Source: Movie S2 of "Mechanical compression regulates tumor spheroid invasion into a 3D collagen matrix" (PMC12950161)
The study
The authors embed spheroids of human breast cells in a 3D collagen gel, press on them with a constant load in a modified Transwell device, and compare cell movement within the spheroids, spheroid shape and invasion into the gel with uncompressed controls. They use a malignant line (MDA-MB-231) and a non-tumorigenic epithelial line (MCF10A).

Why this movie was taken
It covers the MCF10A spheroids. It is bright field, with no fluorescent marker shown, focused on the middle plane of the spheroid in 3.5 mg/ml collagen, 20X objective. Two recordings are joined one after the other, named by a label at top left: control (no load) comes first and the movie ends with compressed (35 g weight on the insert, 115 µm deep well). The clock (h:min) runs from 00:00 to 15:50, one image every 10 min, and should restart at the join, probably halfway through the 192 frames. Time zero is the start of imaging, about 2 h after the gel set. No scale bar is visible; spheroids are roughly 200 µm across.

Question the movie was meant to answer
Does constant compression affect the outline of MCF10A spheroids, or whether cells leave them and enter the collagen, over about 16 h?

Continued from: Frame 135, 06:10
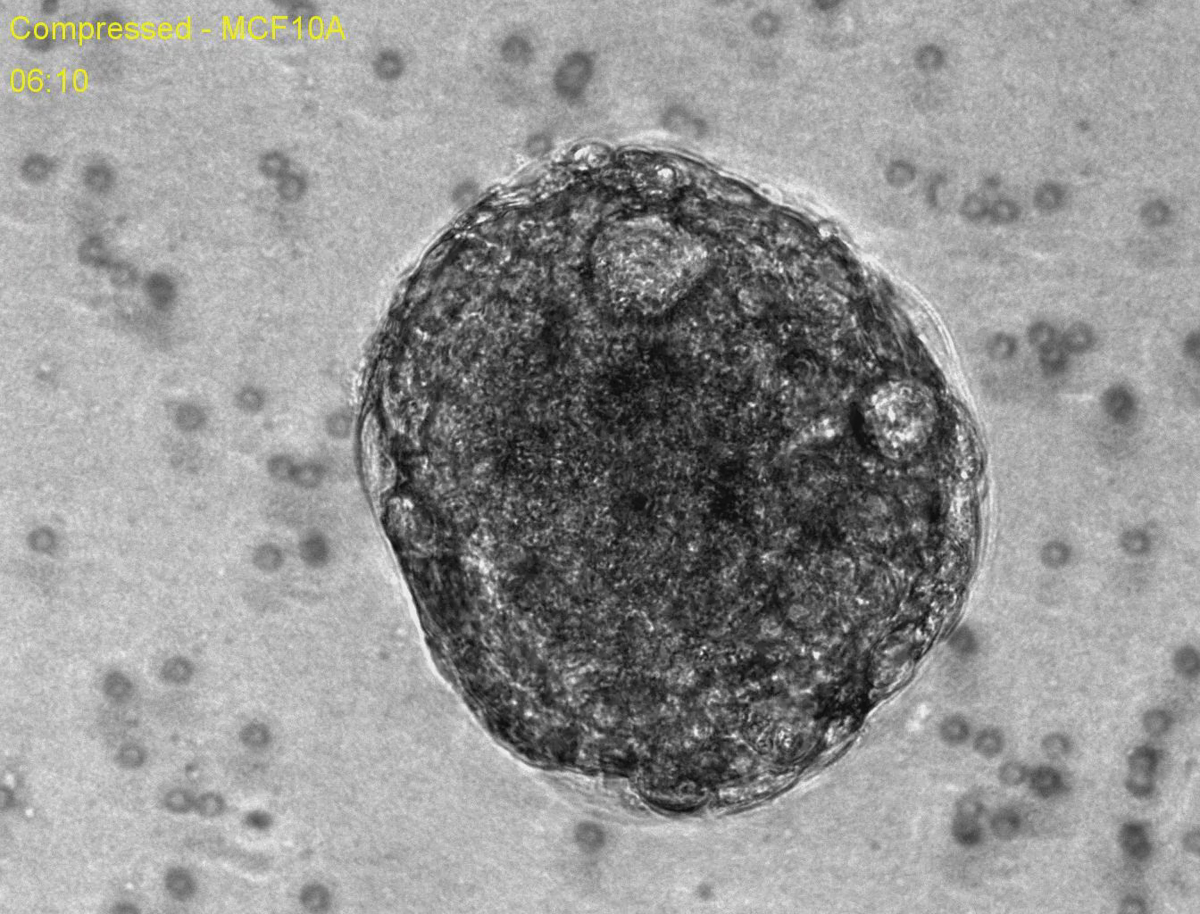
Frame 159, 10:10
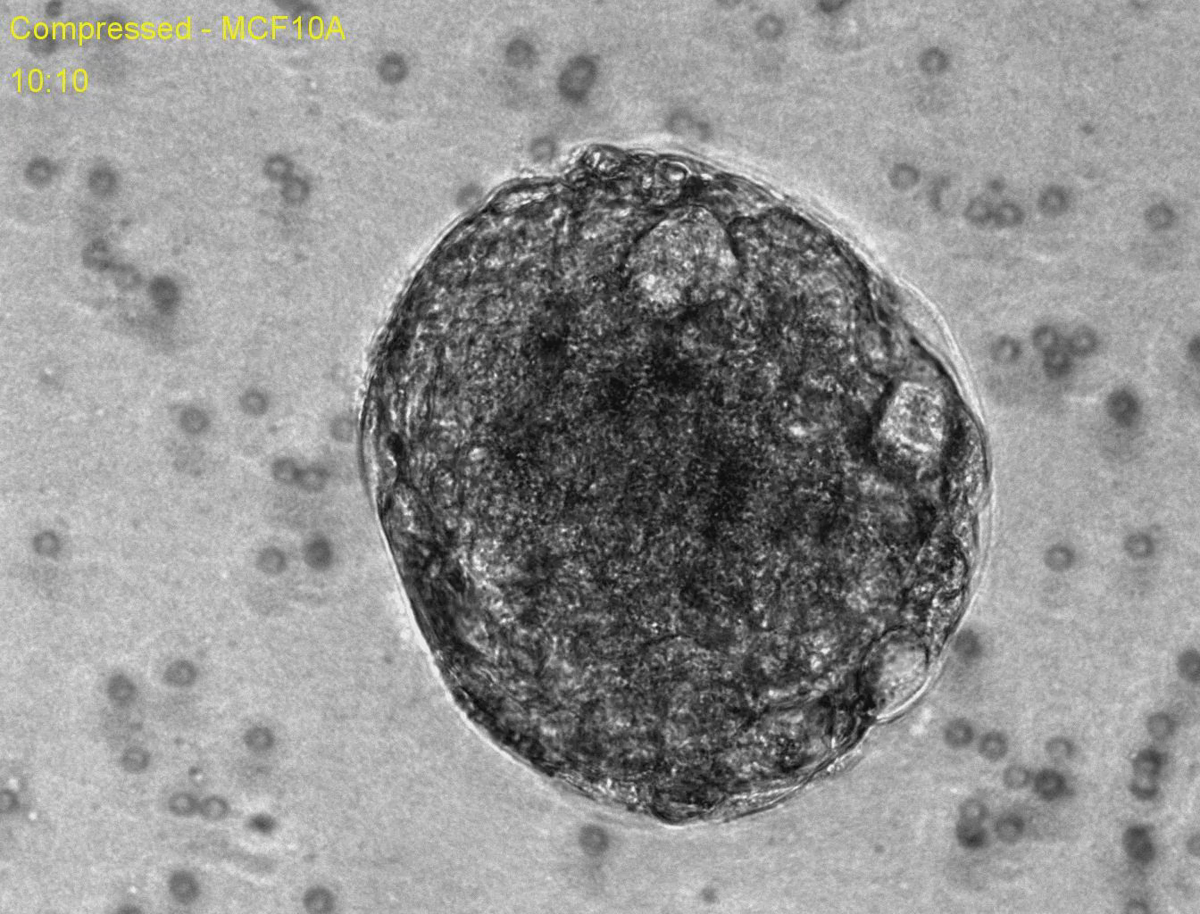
The loaded MCF10A spheroid keeps its cells moving around two persistent inclusions while another space enlarges at its edge. The grainy patch near the flank stays about 25 µm across but changes from round to boxy between 07:30 and 08:50. Straight sides suggest that neighbouring cells now press or pull on it more strongly than anything inside pushes back: it may be soft granular material, or a fluid pocket at low pressure packed between taut cell faces. A pale streak running inward from it disappears by 08:10, perhaps a cleft between cells that closed. The upper-pole patch keeps its size while its border reshapes.

Just beside the lower-flank notch, the small oval that was already present swells from about 06:50 to roughly 25-30 µm and becomes clear and sharply bounded, bulging the rim slightly. It resembles the earlier rim pockets and is probably fluid-filled, but has not collapsed.

The pale gap on the opposite flank narrows as the surface layer settles back against the cells, while the gap above the boxy patch remains open. The overall width is unchanged, so 10 h of load has produced no visible progressive spreading, and no cell enters the collagen.

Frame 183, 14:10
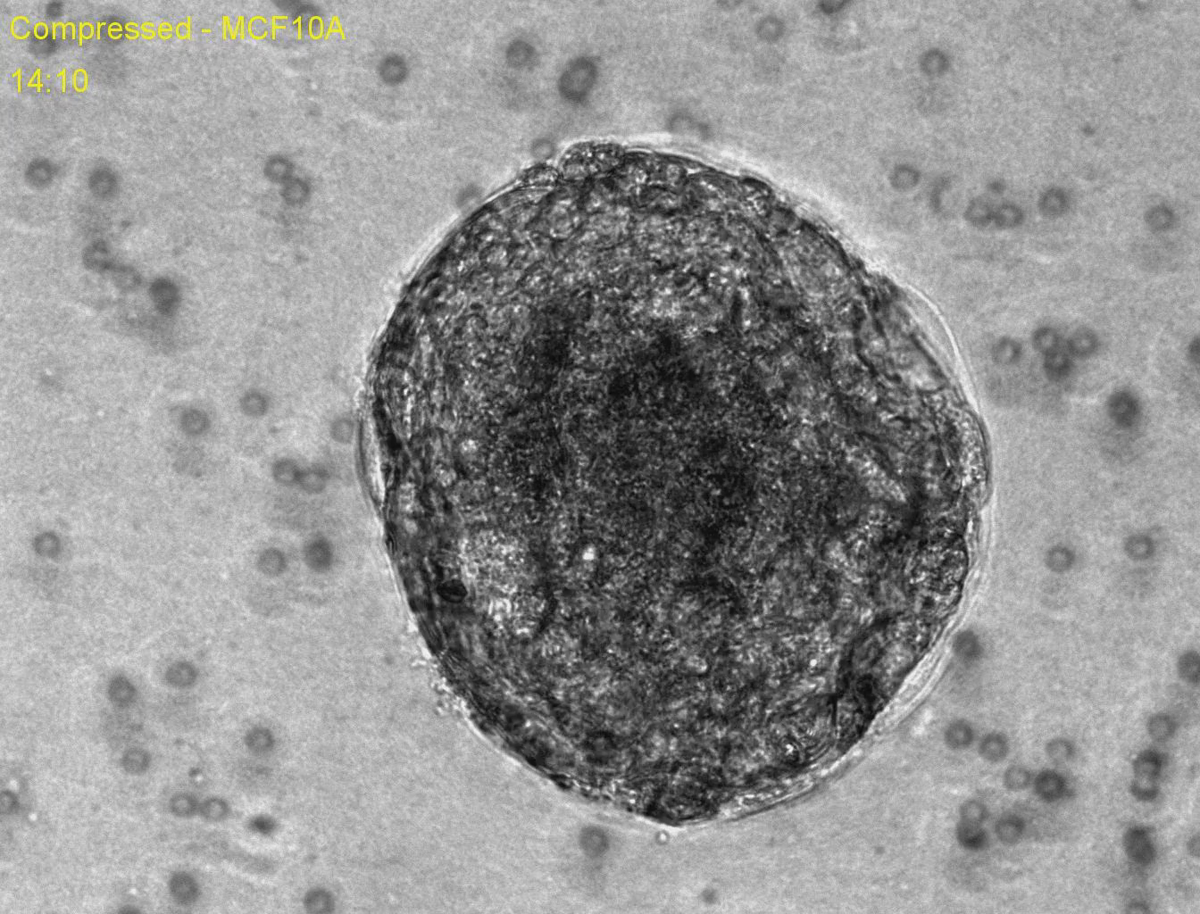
The loaded MCF10A spheroid loses three inclusions and forms another, so its internal spaces keep turning over under constant load. The boxy one is intact at 10:40, about half its size at 10:50 and gone by 11:00, while pale spaces beneath the neighbouring rim become more prominent. Loss within 20 min suits a pocket leaking fluid, perhaps partly into that space, although extrusion or movement out of focus could look similar. The clear oval by the notch flattens more slowly over the next hour, as dark cells occupy its inner side and a pale crescent remains beneath a thin outer layer. The upper-pole patch loses its sharp border from about 11:00 and fades over several hours, more like gradual infilling by neighbours. The background pores stay equally sharp, so no obvious focus jump explains three changes starting close together; a shared mechanical disturbance is possible but unproven.

Meanwhile a granular patch enlarges in the opposite lower flank, sharpest around 12:10-13:30, then partly loses its border. The pale gap beneath the surface layer there widens again, perhaps as cells pull inward or released fluid lifts it.

Small granules appear outside that flank by 12:10 and accumulate, probably blebs or debris. Overall width is unchanged, and no cell invades the collagen.

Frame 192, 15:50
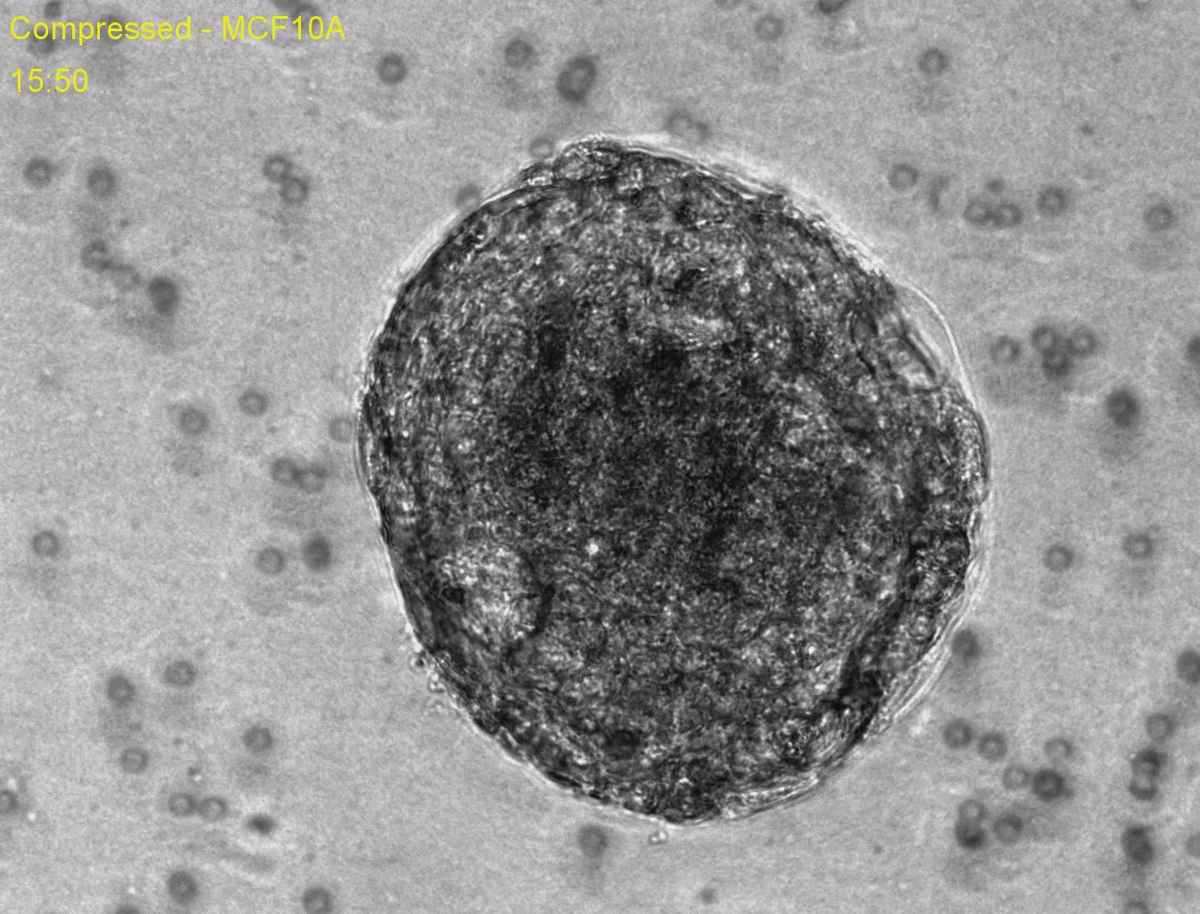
The loaded MCF10A spheroid keeps rearranging internally to the end without releasing cells. Its lower-flank granular patch, which had partly lost its border, rounds up again by 15:30-15:50 to roughly 30 µm, with dark material curving along its inner side. Neighbouring cells are probably reorganising around a pocket of fluid and debris, though its contents are unproven and part of the sharpening could be movement through focus. In the upper core, a narrow pale streak becomes distinct by 15:10 and persists, perhaps a cleft opening between cells.

On the patch's side, the gap beneath the surface layer narrows late as cells and layer come together again. On the other side the thin layer still stands off the cells, spanning the space without tearing visibly.

The outer granules remain small and non-protrusive. Overall width is unchanged, and no cell has entered the collagen in about 16 h, as in the control. For these two spheroids, constant load neither triggers visible invasion nor progressively changes the overall outline; any immediate flattening remains untested without a pre-load image.

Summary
MCF10A spheroids behave as cohesive epithelial clusters: cells rearrange and small spaces open and close inside a sealed surface, probably held by cell-cell adhesion and cortical tension known from other work. The unloaded spheroid rounds slightly by 04:00, leaving a thin layer outside its lower pole, then keeps its overall size. A translucent pocket beneath its rim grows from about 01:20 and empties between 09:30 and 09:40: the rim sinks inward while a thin arc jumps 8-9 µm outward. Projections span the gap from about 12:40 to 14:30, and after 14:40 the arc's lower end is drawn back to the cells. No cell enters the collagen.

The compressed spheroid, a different and wider one, starts smooth and closed. A clear oval at its upper rim swells until 03:40 and collapses by 04:00. Granular patches in the core and flank appear, change shape and disappear; a boxy one is lost between 10:40 and 11:00, and the upper-pole patch fades more slowly. Another persists in the lower flank at 15:50. Thin layers stand off parts of the rim. Overall width stays nearly constant, and no cell leaves.

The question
Constant compression does not visibly drive MCF10A cells into collagen: both margins remain closed from 00:00 to the last frames, without strands or escaping cells. This is not a failure to see invasion, because in the companion MDA-MB-231 movie, made the same way, spindle-shaped cells stand in the gel around the compressed spheroid by 06:10 and are numerous by 15:40. The compressed MCF10A outline changes locally, but its projected area stays within about 2% over 16 h (compare 00:00, 10:10 and 15:50), and the control's shrinks by about 3%. The compressed spheroid is about 20% wider than the control at 00:00. The MDA-MB-231 pair differs in the same direction, which fits flattening at loading, but spheroid size variation is not excluded.

The movie answers partly. It is clear on invasion for these two spheroids at the midplane, but weak on shape, since each condition has one spheroid, no pre-load image exists, and height is unseen. Fine protrusions or invasion above or below focus could be missed.

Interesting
1. Rim pockets swell over hours and vanish within about 10-20 min in both conditions (control 09:30-09:40, compressed 03:40-04:00). They could be fluid-filled spaces that rupture, an early form of lumen behaviour. I am fairly confident of rupture in the control, because cells move in as the outer layer moves out; less so of the mechanism that fills them. Fluorescent dextran, membrane and ZO-1 imaging, and ion-transport inhibitors would test this.

2. A thin layer can be separated from the cells in both spheroids. In the control it is lifted outward as the pocket empties, holds for 5 h, and is pulled back where cell projections spanned the gap, so it is probably a compliant sheet that cells can grip, such as early basement membrane; a thin cell sheet or a displaced gel edge is possible. In other work MCF10A acini lay down basement membrane from the first day, and it supports them mechanically and slows the passage of dextran (PMC4684506), so here it might help contain fluid and cells. My confidence is moderate that it is not the undisturbed collagen wall, low on its composition. Laminin, collagen IV and membrane staining with collagen reflection imaging would distinguish these.

3. The compressed spheroid forms more large inclusions, several of them granular. Load might promote internal separation or cell death, but size and natural variation could explain it. My confidence is low. Counting inclusions in many size-matched spheroids, with caspase-3 and membrane-permeability dyes and 3D imaging before and after loading, would test it.

